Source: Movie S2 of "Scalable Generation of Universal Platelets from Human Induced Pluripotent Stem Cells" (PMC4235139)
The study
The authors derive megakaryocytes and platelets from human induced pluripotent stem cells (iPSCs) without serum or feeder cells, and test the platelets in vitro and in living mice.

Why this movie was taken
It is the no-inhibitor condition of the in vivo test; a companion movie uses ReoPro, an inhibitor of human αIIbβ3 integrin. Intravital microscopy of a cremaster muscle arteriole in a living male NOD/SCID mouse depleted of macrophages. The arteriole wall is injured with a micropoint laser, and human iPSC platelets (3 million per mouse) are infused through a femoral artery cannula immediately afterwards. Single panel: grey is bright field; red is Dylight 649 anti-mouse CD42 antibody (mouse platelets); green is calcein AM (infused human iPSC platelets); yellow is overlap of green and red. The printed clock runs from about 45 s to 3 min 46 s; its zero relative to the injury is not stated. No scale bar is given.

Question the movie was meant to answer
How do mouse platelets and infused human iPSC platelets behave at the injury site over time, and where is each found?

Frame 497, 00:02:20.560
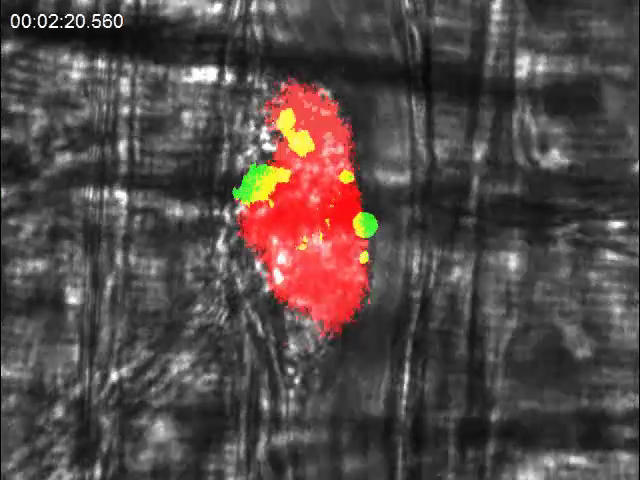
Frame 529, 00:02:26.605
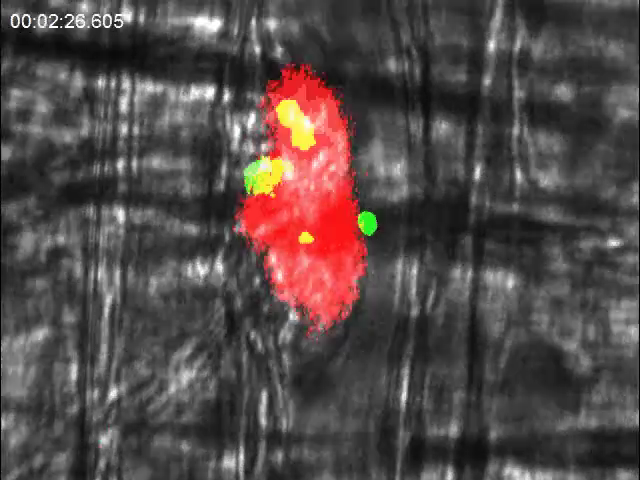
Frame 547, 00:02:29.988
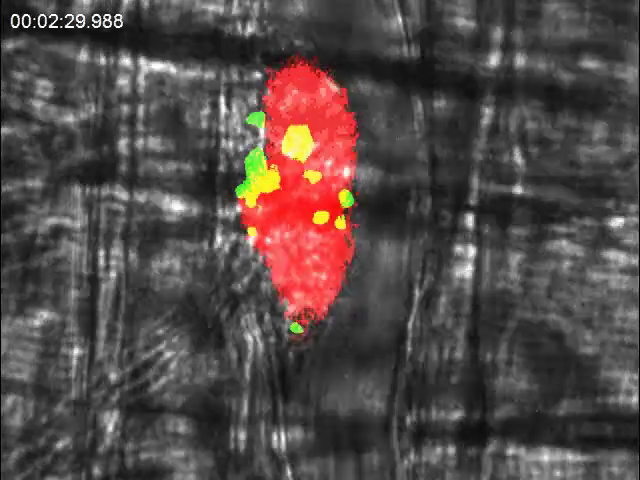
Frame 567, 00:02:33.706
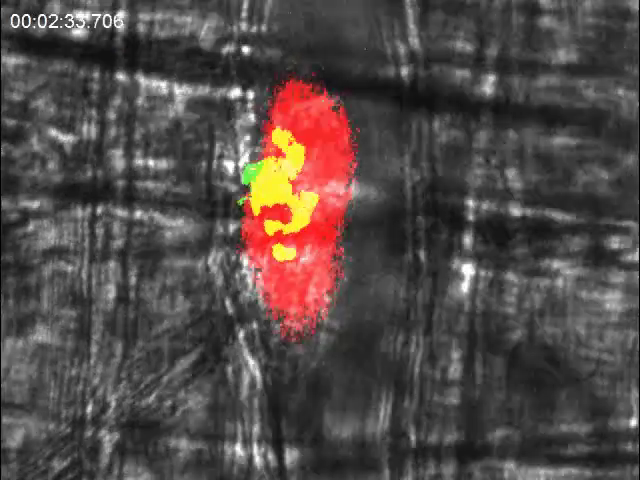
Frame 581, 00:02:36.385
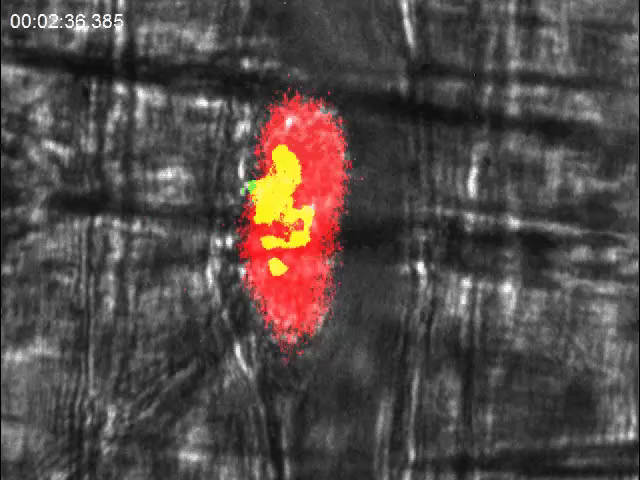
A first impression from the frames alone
Mouse mass slides or treadmills past fixed human platelets. Between about 2:09 and 2:33 CD42 signal advances beyond the tip and recedes at the branch end, while the wall-anchored human group, the branch and the muscle stay put until 2:29.6. The human body at the tip also changes from a CD42-free cap (frames 297-327) to a body well behind the CD42 front (frames 497-545). The human platelets thus act as fixed markers showing that the mouse part deforms or turns over around a fixed part. Loose outer platelets may be dragged or rolled by flow over a stable core, or captured at one end and shed at the other. The movie cannot separate these.

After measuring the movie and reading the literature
Mouse clot outline shifts around fixed human platelets
In one clot growing in a living mouse artery, the mouse-platelet outline moved along the vessel by roughly a sixth to a fifth of its length, while all nine human platelet bodies that could be compared moved far less.

A laser-injured mouse arteriole builds a plug of its own platelets (red), and a few infused human platelets (green, or yellow on red) lodge in it. The first reader thought the mouse mass moves past the human platelets. The relative movement of the outline is there for a limited period. Its cause cannot be tested with these files: that needs a traceable mark on the mouse platelets, a known flow direction and imaging at one depth.

The still frames hide abrupt changes in the human pattern, at about frames 381, 419, 479, 547, 627 and 667. They look like changes of focal depth (inference), so bodies cannot be followed across them, including the claimed change from a cap to a buried body. Frame 547, however, briefly returns to the pattern of frames 423-475. In that comparison 9 of 9 human bodies reappear; 8 moved 10 px or less and the ninth 10.7 px. The red tip moved 47 px and the tail 39 px in the same direction, while both vessel walls beside the plug and the side branch stayed aligned. Across the depth steps the red outline changes by only 3-12 px, in either direction.

Supporting comparisons within one pattern are thinner. From frames 483-493 to 537-545 the tip moved 29 px and the tail 17 px, against 9 px or less for the 4 bodies matched of 7; 3 were lost from view. From 423-435 to 469-475 the edges moved only 13-14 px; 7 of 8 matched bodies moved 10 px or less. In frames 577-621 the contrast is absent: a merged human group moved 17 px, more than the red edges.

I lean towards uneven gain and loss of mouse platelets around held human bodies (about 45%). The one human body at the lumen edge moved slightly the opposite way while red receded past it. Drag by flow remains plausible (about 30%): most human bodies shift slightly tipward, and weak texture motion in the upper plug runs tipward, though control regions give spurious velocities. A slow change of depth or tilt is the main remaining artefact (about 15%); an edge-blur test showed no sign of it but was weak.

The ReoPro movie shows a weaker version with one human body. The paper's text passages, Figure 6 and supplements mmc1 and mmc5 give counts, a Tmax still and legends, not this motion. Deforming clot outlines in this injury model are known (PMC10771506). What is left as new is the use of human platelets as landmarks in one plug.

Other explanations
A. Loose mouse platelets dragged or rolled by flow over a held part: about 30%. For: both ends move together, weak texture drift, small tipward shifts of most human bodies. Against: the one lumen-edge human body did not go along. Flow direction unknown.

B. Slow depth or tilt change, or thresholding of out-of-focus CD42 light: about 15%. For: depth-like steps are real and the matched endpoint is one frame. Against: outline changes at steps are small and of both signs; the roughness of the outline does not sharpen at one end and blur at the other (tip index 2.1 to 1.6, tail 2.5 to 1.7 from frame 425 to 547, noisy). That edge test is weak: its control separated only the strongest added blur.

C. Stage, muscle, wall or channel shift: below 5%. Wall and branch residual 0 px; human bodies in the other channel stay.

D. Contraction alone: about 5%. Explains loss at the tail and lumen edge and the late shrinkage, not a 47 px tip advance; may contribute after frame 545.

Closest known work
Nearest: PMC10771506 (opened): tracks CD41 clot outlines in mouse cremaster laser injury and attributes changing shape to growth, deformation under flow, contraction and embolisation. Same: outline kinematics, slow deformation. Left as new: transfused human bodies as in-plug landmarks, and an outline moving along the vessel relative to them.

PMC13004377 (opened): core and shell model with growth, shrinkage and stabilisation; cites a proposed fluid-like outer region. Differs: a model without mechanical shape change.

PMC5576334 (opened): calcein-labelled transfused platelets and thrombus stability in carotid injury. Differs: detachment and occlusion, not relative displacement.

PMC3788741, PMC4627739, PMC10275038: search openings only; simulations.

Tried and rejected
Stage drift or wall movement: rejected. Focus steps as the cause: edge changes too small and of mixed sign. Return of the frame 423-475 pattern at 641-667 was only partial (J about 0.3-0.4), so not used. CD42 texture tracking with injected-motion controls: inconclusive, because the overlay is saturated and muscle texture lies over the plug. Edge-blur test for tilt: first try failed, rerun noisy with a weak control. Later block 577-621: contrast absent. Flow direction: not readable; passing bodies leave single-frame marks. Eight literature searches gave few relevant papers (36 list them); the search limit was then reached.

